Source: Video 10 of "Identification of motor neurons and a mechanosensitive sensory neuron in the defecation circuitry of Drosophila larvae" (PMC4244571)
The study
The authors examine the rhythmic defecation behaviour of living Drosophila larvae and the neurons connected with it. One is the anus sensory neuron (ASN), a single neuron whose cell body lies on the anterior side of the anal slit and whose dendrites surround the slit. They compare this neuron in wild-type larvae and in mutants of candidate mechanotransduction channels.

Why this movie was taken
It is the test of the TRP channel INACTIVE (IAV). The larva is an iav1 mutant (iav1/y; NOMPC-Gal4/UAS-GCaMP5, UAS-mCherry). GCaMP5 (green, brighter when calcium rises) is driven by NOMPC-Gal4; mCherry is co-expressed, but the frames seen show only green. A third-instar larva, kept on sucrose for 4–6 h to clear its gut, lies in PBS under a lightly pressed cover glass and is filmed by confocal microscopy (20× air objective). The larva can move slightly. Single panel, 171 frames; no clock or scale bar is visible, and frame interval and scale are not stated.

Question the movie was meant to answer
In an iav1 mutant, does the calcium signal of the ASN change during the recording, and how does any change relate to movements of the anus?

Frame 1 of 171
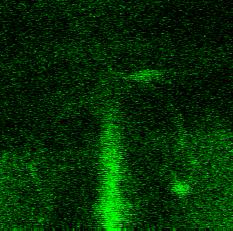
The anus of a third-instar larva is a slit closed by muscle, and in this system a single anus sensory neuron (ASN) sits at its anterior side and wraps the slit with dendrites. That placement suits a stretch sensor: opening or deforming the slit would pull on the dendrites, open mechanically gated channels and depolarise the neuron, and calcium would rise and brighten GCaMP5. INACTIVE, a TRPV channel subunit needed for full mechanical signalling in chordotonal organs (PMC11418168), is one candidate for this step. The iav1 mutant, a null, asks whether the ASN can still respond when the anus moves.

At the start, a spindle-shaped GCaMP5-positive body lies just beyond one end of a long bright band. I read the band as probably the anal slit, with cuticle or gut autofluorescence contributing, and the spindle as the likely ASN soma, with a faint process reaching toward the slit's midline. Short, very faint strands flank the slit on both sides and are probably parts of the dendrites, so some of the arbor may already lie in the focal plane. A rounder body to one side may be another NOMPC-Gal4 cell; its identity is uncertain.

The soma is modestly above background and the slit looks narrow, consistent with a closed anus and a resting neuron, but one frame sets only a baseline. Without visible mCherry, later brightness changes could also reflect movement out of focus.

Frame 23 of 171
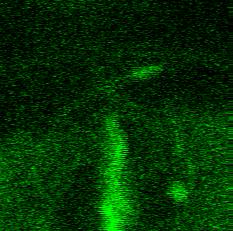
The anal region stays quiet for most of this interval, then the slit begins to deform by frame 23. The band I take for the slit had been straight, but its anterior part now bends sideways and narrows, probably because muscles around the anus or in the body wall have started to contract. The tissue shifts unevenly: the likely ASN soma moves slightly anterior and tilts, while the rounder cell beside the slit moves slightly posterior. That suggests local strain as well as whole-larva drift, although the slit has not clearly opened.

The soma's GCaMP5 signal stays close to baseline, so no calcium rise accompanies this first deformation. This does not yet show that losing INACTIVE silences the neuron: the strain may be too small to open its channels, or calcium may lag behind the movement. The diffuse brightening of tissue flanking the slit more likely reflects a change of focal plane than neural activity.

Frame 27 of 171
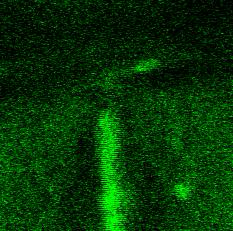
The anterior slit largely recovers from its bend, but the anal region goes on lengthening. The bend eases over successive frames and by frame 27 the band is nearly straight again, which fits relaxation of a brief, weak muscle contraction, or a slit straightened as the tissue is pulled along its length. The slit stays narrow, so I see no opening.

The likely ASN soma and the anterior end of the slit slip slightly posterior together, then jump anterior in the last step, keeping roughly the same spacing. The rounder cell beside the posterior slit lags in that jump, so its distance from the soma is now about 10% longer than at the start. The soma is carried along with the slit's anterior end, but the tissue the dendrites run through is being stretched lengthwise; muscle pull could do this, as could a tilt of the larva.

The soma looks shorter in frame 27, but its GCaMP5 signal does not clearly rise, and tilt or focus could explain the shape. The absence of a delayed rise makes calcium lag a weaker explanation for the earlier silence, although the unknown frame interval limits this. A lengthwise stretch of this size has so far not excited the iav1 neuron.

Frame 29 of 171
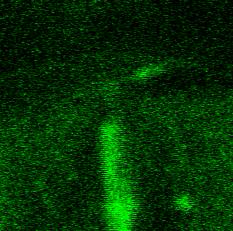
The anal region deforms again, in the posterior part of the slit and along its whole length. The posterior band broadens toward the rounder cell, beginning in frame 28 and more clearly by frame 29, while the anterior part stays narrow. The slit walls may be starting to part or roll as muscles around the anus change tension, but a tilt that brings more of the wall into focus would look similar, so I would not yet call this opening.

The tissue first slips slightly anterior, then moves posterior in frame 29. The rounder cell travels farther than the likely ASN soma, and the distance between them is now about 16% longer than at the start, while the gap from soma to the slit's anterior end has widened only slightly. The dendrites running back along the slit are therefore probably under growing lengthwise stretch.

The soma's GCaMP5 signal does not rise; it is slightly more diffuse in frame 29, probably from focus. The iav1 neuron shows no calcium response so far, although the lengthwise strain is no longer small.

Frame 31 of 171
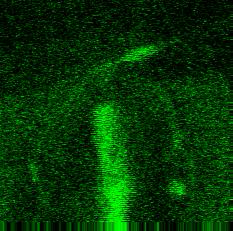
The iav1 mutant's ASN now begins to respond as the anus deforms further. The soma's GCaMP5 signal, level until frame 29, steps up in frame 30 and again in frame 31, while the rounder cell does not brighten. A focus change can still contribute, because the process from the soma sharpens in frame 31, but brightening limited to the ASN points to the start of a calcium rise.

The broadening that began in the posterior slit spreads anteriorly through frames 30 and 31, so the change in the slit walls persists, though there is still no clear open gap. The distance from the soma to the rounder cell reaches about 120% of its starting length. Lengthwise stretch and slit broadening thus both precede or accompany the first brightening, and the frames cannot say which one the neuron senses.

The ASN also shows more of its shape. Its process arches past the slit's anterior end, and the faint strands on both sides stand out more clearly. These are probably dendrites embracing the slit, although their continuity with the soma is unresolved. The common anterior jump in frame 31 may partly reflect image alignment, given the padded edge.

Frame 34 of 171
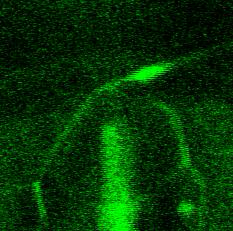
The iav1 mutant's ASN is now clearly responding. Its soma brightens at each step and is close to saturation by frame 34, and the dendrites on both sides of the slit, the process that joins them to the soma and the process on the far side of the soma brighten too. The rounder cell keeps its brightness, so this is not a gain in illumination or a refocusing of the whole field, and the dendrites were already faintly in view while the soma was dim. A calcium rise through soma and dendrites is the best reading, and it means the neuron can be excited without INACTIVE. In the wild-type larva of the same study, ASN soma and processes light up together in the same way during anal movements. Better local focus may add to the sharpness of the thin processes; without mCherry its share cannot be measured.

One dendrite is now traceable from the soma around the slit's anterior end, which settles much of the earlier doubt about continuity and identity. The opposite process, leading away from the slit, is probably the axon.

The posterior slit broadens further, still without a clear gap. Soma, slit and dendrites shift posterior together in the last step, the span between the dendrites barely changes, and the lengthwise stretch built up over the preceding frames is held. The trigger could be that stretch, the broadening of the slit wall, or both.

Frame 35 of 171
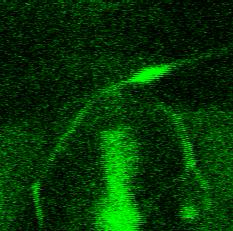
The anal region now strains the ASN a little more directly. The soma barely moves, while the anterior end of the slit and the rounder cell slip posterior, widening the soma-slit gap. The dendrite on the rounder cell's side bows outward and the lower part of the opposite one shifts slightly the other way, so the arch around the slit spreads modestly. Muscles pulling on the anal wall, or pressure behind it, could do this and would tension the dendrites; a tilt of the larva is also possible.

The slit's anterior end becomes broader and blunter and its posterior part swells a little more, with a narrower waist between, but no open gap appears.

The soma's GCaMP5 signal stays near saturation and the dendrites stay visible, without a clear further rise. Brightness persisting as tissue shifts fits sustained calcium elevation in the iav1 neuron, but saturation hides any increase and focus remains an alternative. Because the soma brightened before this spread, the spread cannot have started it.

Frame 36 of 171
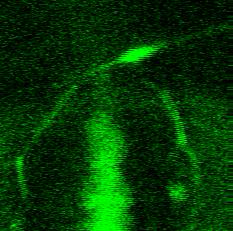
The tissue around the anus continues to spread sideways, so the ASN's dendritic arch is probably being stretched a little further. The two dendrites now lie about 4-5% farther apart at matching landmarks, each having moved outward relative to the soma. The slit also broadens at its waist, evening out the narrowing between its anterior end and swollen posterior part. Muscle pull on the slit walls, or pressure from behind, would explain both changes, but flattening or tilt under the cover glass could as well. There is still no open gap.

Soma, slit and rounder cell jump together, anteriorly and sideways, with the soma-slit gap almost unchanged. This common shift is whole-larva movement and adds little strain.

The soma's GCaMP5 stays near saturation and the dendrites stay bright despite the jump. The iav1 neuron is therefore probably sustaining its calcium as the tissue widens, but any further rise is hidden and focus remains uncontrolled.

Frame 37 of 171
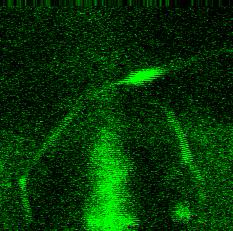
The anal region moves posterior almost as a unit, so the ASN gains little new strain. Soma, dendrites, slit and rounder cell all travel a similar distance, reversing the previous anterior jump; a padded edge means that some of this may be realignment. The dendritic arch keeps the width it had just gained, so the spread of the last two steps is held rather than released. The soma moves slightly farther than the slit, perhaps easing tension at the anterior end, while the slit broadens further along its middle and posterior parts.

The soma's GCaMP5 stays near saturation, and the arch and the axon-like process keep their brightness. Only the short process between soma and arch and the far end of the dendrite on the rounder cell's side fade. Calcium falling in the neuron should dim all the thin processes, so a small tilt that takes these two stretches out of focus explains the patchy loss more simply. The slit shows no clear gap, and the neuron's activity probably continues.

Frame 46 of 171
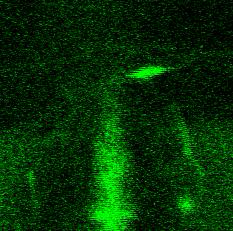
The anal region is relaxing from its sideways spread, so the ASN's dendrites are probably being unloaded. The two dendrites come about 4% closer at their bends, mainly because the one opposite the rounder cell moves inward. The posterior slit narrows and its band extends anteriorly toward the soma again, as expected if anal muscle tension or pressure behind the wall eases. The larva tilting back could look similar.

The dendritic arms stay bright through frame 40, as does the saturated soma. From frame 41 both begin to fall: the dendrites dim progressively until the arch near the slit is almost lost by frame 46, and the clipped core of the soma shrinks to well under half its area, although its peak still looks bright. Saturation had hidden the start of the soma's decline, so soma and dendrites probably turn down together. Calcium clearance as strain is released would do this, with small-volume dendrites emptying fastest. The rounder cell does not dim and the anterior slit brightens, so focus is not lost everywhere, although the dendrites may have shifted slightly in depth.

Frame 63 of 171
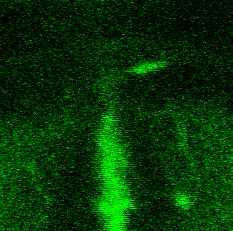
The ASN is returning toward rest, but slowly. Its soma dims steadily through the whole interval, leaves saturation at about frame 52, and by frame 63 keeps some 40% of its visible rise, while holding its spindle outline. The dendrites are back near their faint starting level by about frames 52-58. The slit narrows slightly and its edges firm up, so sideways strain is likely easing, but the lengthwise stretch is held: soma and rounder cell stay almost as far apart as during the rise. Either the neuron follows slit widening more than length, or its channels adapt to a held stretch and calcium pumps then clear the cytoplasm.

The rise took only a few frames and this fall takes many more, an asymmetry also seen in the wild-type ASN of the same study. The rounder cell holds its brightness, which argues against bleaching or a general loss of focus. The slit's anterior part has brightened, however, so the focal plane may have moved a little.

A rise and fall that loosely follow anal deformation strengthen the case that the iav1 neuron still responds, without proving it. The slight anterior shift at the end is mostly shared by the tissue.

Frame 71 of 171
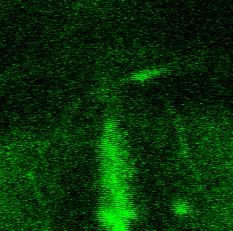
The ASN continues to drift down toward rest, with no new calcium response in this iav1 larva. The larva shifts the anal region posterior, briefly anterior around frame 70, then posterior again by frame 71. Soma, slit and rounder cell travel together with nearly constant spacing, and the slit keeps its width, so the dendrites are probably being carried rather than stretched. The anterior tip of the slit fades in and out slightly, but this does not last.

The soma's GCaMP5 signal falls further, to about a quarter of its visible rise by frame 71, without a rise after either shift. That fits a neuron tuned to local deformation of the anus rather than to whole-body displacement, although weak strain or a recovering neuron could also explain the silence. The tissue is still held about 18% longer than at the start while calcium declines, so a steady lengthwise stretch does not keep the neuron active.

The process toward the arch and faint dendritic strands reappear at times, notably around frames 66-67 and 70, while the soma stays dim. At least part of the ASN is therefore still near focus, which favours calcium clearance over focal loss for the earlier dimming.

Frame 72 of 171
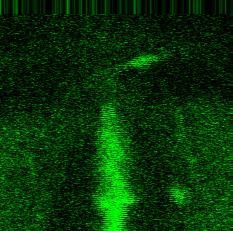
The iav1 mutant's ASN stays near rest while the larva jerks the anal region anteriorly. Soma, slit and rounder cell travel almost the same distance, so the spacing between neuron and anus barely changes and the dendrites probably feel little extra stretch. The slit keeps its narrow anterior part and broader posterior part, with no sign of opening. A body-wall contraction could carry the whole region like this without engaging the anal muscles; the padded edge means realignment also affects the apparent distance.

The soma's GCaMP5 signal remains below saturation and does not clearly rise. It looks slightly plumper and its process toward the arch is a little easier to follow, while the rounder cell becomes more diffuse, so a small tilt or motion during the scan is the likely cause. Another fast shared movement without a response fits a neuron insensitive to displacement alone, although a delayed rise could still follow.

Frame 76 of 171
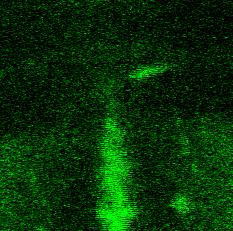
The ASN stays near rest as the anal region reverses direction. The tissue moves a little farther anterior in frame 73, pauses, then slides posterior through frames 75 and 76, faster in the last step. The return is shared: soma, slit tip, posterior swelling and rounder cell travel nearly the same distance, and the spacing between soma and rounder cell, still long, changes by hardly more than 1%. A body-wall contraction relaxing, or the whole larva sliding under the cover glass, would carry the anus like this, and the dendrites probably feel little new stretch. The slit keeps its width and shows no opening.

The soma's GCaMP5 signal flickers but shows no lasting rise, so the delayed response left open at frame 72 has not appeared. The soma looks thinner, and its process toward the arch is lost from about frame 75, probably through focus or tilt. Earlier brightening accompanied slit broadening and lengthening, and neither is happening now, so this silence again fits a neuron that ignores displacement alone.

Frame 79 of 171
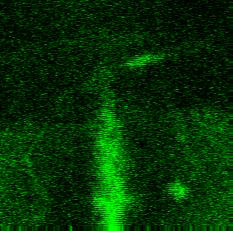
The iav1 mutant's ASN remains near rest while the larva rocks the anal region back and forth. The tissue moves anterior in frame 77, returns posterior in frame 78, then makes a larger anterior jump in frame 79. Soma, slit and rounder cell travel almost together, with the posterior slit and rounder cell moving only slightly farther in the last step, so the dendrites probably feel little new stretch. Body-wall movement could produce this without anal muscle action; the padded edge suggests realignment contributes to the last jump. The slit neither broadens nor opens.

The soma's GCaMP5 shows no sustained rise, so repeated shared movement still fails to excite the neuron. A faint arch at the slit's anterior end and a strand on the rounder cell's side reappear in frame 77, and part of the soma's process is visible again in frame 79. Because the soma does not brighten with them, a focus change explains this better than calcium entry.

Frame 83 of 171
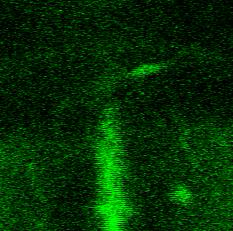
The iav1 mutant's ASN stays near rest as the anal region settles back after the last anterior jump. The tissue holds still in frame 80, slips posterior in frame 81, then creeps on more slowly. The soma travels farthest, the posterior slit less and the rounder cell least, so the distance from soma to rounder cell shortens by about 4%. This is the first clear release of the lengthwise stretch that built up before the neuron brightened, and it probably slackens the dendrites; relaxing body-wall muscle could do it, as could a slight tilt.

Faint dendritic strands on both sides of the slit come and go, but their separation is about the same at the start and end. The slit neither widens nor opens, so there is little sideways load. The soma thins in frame 81 and looks plumper by frame 83, with GCaMP5 staying well below saturation, which fits tilt or focus better than calcium entry. Silence here says little about whether the neuron can respond, because the tissue is being unloaded.

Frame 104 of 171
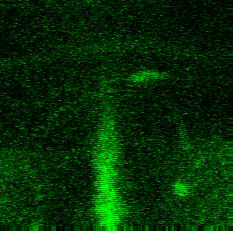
The anal region returns to its original length and width, and the ASN finishes returning to rest. The soma creeps posterior while the rounder cell moves anterior, bringing them about 10% closer along the slit's axis. Two thirds of this happens by frame 93 and the rest by about frame 102, after which the spacing holds near its value in frame 1. Because the two cells approach each other, this is real shortening of the tissue or tilt rather than drift. Release of the earlier lengthwise stretch, by slow muscle relaxation or settling under the cover glass, could produce it.

The slit also narrows, by roughly a fifth in its middle and posterior parts, back to about its starting width, without opening. Both kinds of load on the dendrites are therefore easing, although the strand on the rounder cell's side stays about as far from the slit.

The soma rotates back and its GCaMP5 fades the last part of the way to its starting level by about frame 100, so the iav1 neuron shows no response to slow shortening. That suits a cell driven by stretch or widening. The strand's recurring visibility means part of the ASN remains near focus while dim.

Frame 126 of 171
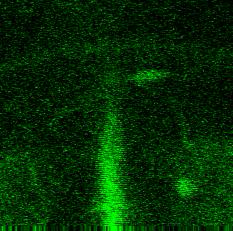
The iav1 mutant's ASN stays at rest, and the anal region is nearly still. The slit and rounder cell drift slightly sideways together, with the soma following less consistently. The soma-slit spacing only fluctuates, and the shortened distance between soma and rounder cell is held. The dendrites therefore probably gain little strain, as expected if the anal muscles keep a steady tone or the larva has settled under the cover glass. The slit becomes more even in outline as its posterior constriction smooths out, but it neither widens steadily nor opens.

The soma keeps its spindle shape, and its GCaMP5 signal remains at its starting level without a transient. Faint strands recur on both sides of the slit through the interval, in the places where the dendritic arms were faintly seen at the start, so much of the ASN is still near focus while dim. This supports low calcium now and a real calcium rise around frames 30-34. Without a comparable slit deformation, the silence cannot show whether the neuron is still excitable.

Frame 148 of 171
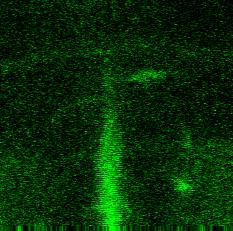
The iav1 mutant's ASN stays at rest, and the anal region holds nearly still. Soma, slit and rounder cell only wander slightly sideways, and the shortened distance from soma to rounder cell is kept. The slit neither widens nor opens, so the anal muscles are probably holding a steady tone and the dendrites carry little changing load.

The soma's GCaMP5 stays low and flickers without a transient. A dendritic strand on the rounder cell's side remains faintly visible through most of the interval, and the opposite arm, hard to follow in any one frame, is still present over the interval as a whole, so the neuron has not left the focal plane.

This long quiet stretch shows no spontaneous calcium bursts while the anus is closed. That makes the brightening around frames 30-34, which came as the region lengthened and the slit broadened, less likely to be random firing. It is still one episode without a visible mCherry control, and nothing here tests the neuron's excitability again.

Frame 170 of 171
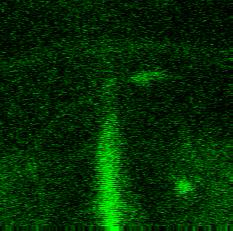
The iav1 mutant's ASN ends the recording at rest, with the anus closed and almost motionless. The soma, slit and rounder cell keep their spacing, and the slit neither widens nor opens, so steady muscle tone, or tissue held under the cover glass, probably leaves the dendrites with little changing load. The soma's GCaMP5 stays low with only frame-to-frame flicker. The strand on the rounder cell's side is hard to follow in frame 170 itself, but both arms persist faintly through the interval, so there is no sign that a lasting loss of focus hides a response.

Over the whole movie, the ASN brightened once. The anal region lengthened by about a fifth up to frame 31 and the slit broadened from frame 28; the soma rose from frame 30 to near saturation by frame 34, stayed bright while the anal wall was spread, and then declined slowly, reaching its starting level only near frame 100. Shared shifts of the region and slow shortening gave no response. This suggests that the neuron can sense anal deformation without INACTIVE, probably through another channel. In the nompC mutant movie of the same study the ASN stays dim while the anus opens wide, which makes NOMPC the obvious candidate. The evidence here is one episode, with no clear opening and no visible mCherry, and it cannot show whether the response is of wild-type size.

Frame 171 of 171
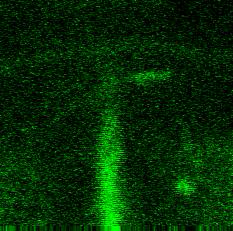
The iav1 mutant's ASN does not visibly change in this last step: it stays at rest beside a closed anus. The soma looks slightly longer and flatter, but its GCaMP5 signal stays within the flicker of the resting frames. The slit and the rounder cell keep their places and the slit does not widen, so the dendrites probably gain no new load. The soma's change in shape is within the flicker between neighbouring frames and needs no calcium entry to explain it.

The recording therefore ends without a second anal deformation of that kind. The conclusion still rests on the single brightening around frames 30-34, which followed lengthening of the region and the first broadening of the slit and probably means that the ASN can be excited without INACTIVE. The quiet ending shows only that the neuron stays silent when the anus is still, not whether it would respond again.

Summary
The anus sensory neuron (ASN) sits at the anterior side of the anal slit and sends dendrites around it. Deforming the slit should stretch the dendrites, open mechanically gated channels and raise calcium. No clock is visible, so times are frame numbers.

The iav1 ASN was dim at the start, with its dendritic arms faintly in view. From about frame 20 the region lengthened: the distance from the soma to the rounder cell beside the slit grew by about 20% by frame 31. A sideways bend of the slit at frame 23 brought no response. The slit broadened from frames 28–29. The soma's GCaMP5 signal rose from frame 30 to near saturation by frame 34, and the dendrites brightened with it. The soma stayed bright as the dendritic arch spread by about 10% in frames 35–37. Soma and dendrites began to fall from frame 41; the dendrites were near their starting level by about frames 52–58, while the soma kept some 40% of its visible rise at frame 63 and reached baseline only near frame 100. Shifts of the whole region in frames 70–79 brought no rise. From frame 80 the region shortened and the slit narrowed, back to about their starting sizes by frame 102, and the neuron stayed quiet to frame 171.

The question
The movie answers the question for one episode. The ASN's GCaMP5 signal does change: it rises in frames 30–34, stays bright to about frame 40, and falls slowly. The rise followed lengthening of the region (frames 20–31) and came with broadening of the slit (from frame 28). Shared displacement (frames 70–79) and slow shortening gave no response. The ASN therefore probably responds to anal deformation without INACTIVE. Focus is unlikely to be the main cause, because the rounder cell kept its brightness and the dendritic arms are faintly visible in the same places when the neuron is dim, before and after. The other movies of the study support this reading: the wild-type ASN brightens in soma and processes together, quickly up and slowly down, whereas the nompC mutant ASN stays flat through a wide opening. Limits remain: there is a single episode, the slit never clearly opened, mCherry is not visible, the soma clips at its peak, and one mutant larva cannot show whether the response is of wild-type size.

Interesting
1. Calcium fell while the stretch was held. At frame 71 the region was still about 18% longer than at the start and the slit wider than in frame 1, yet only about a quarter of the visible rise remained. The neuron may adapt, respond to the speed of stretch, or follow sideways spread, which eased earlier. Larval chordotonal neurons respond transiently to stretch velocity (PMC11418168), but the ASN is a different cell. Moderate confidence in the mismatch, low in its cause. Test: hold controlled stretches along and across the slit with ratiometric imaging.

2. The dendrites reached baseline well before the soma, although both began to fall near frame 41; saturation hid the soma's early decline. The wild-type and NOMPC-rescue movies show the same order. Thin processes may clear calcium sooner, or the soma may have voltage-gated entry or slower clearance. Moderate confidence. Test: fast volumetric imaging with mCherry at unsaturated gain, and calcium-channel knockdown.

3. The rounder cell beside the slit showed no comparable brightening while the ASN was bright. If it is a NOMPC-Gal4 neuron, it may have a different stimulus or threshold. Good confidence in the steady signal, low in its identity. Test: neuronal markers, a no-Gal4 autofluorescence control, and local probing.

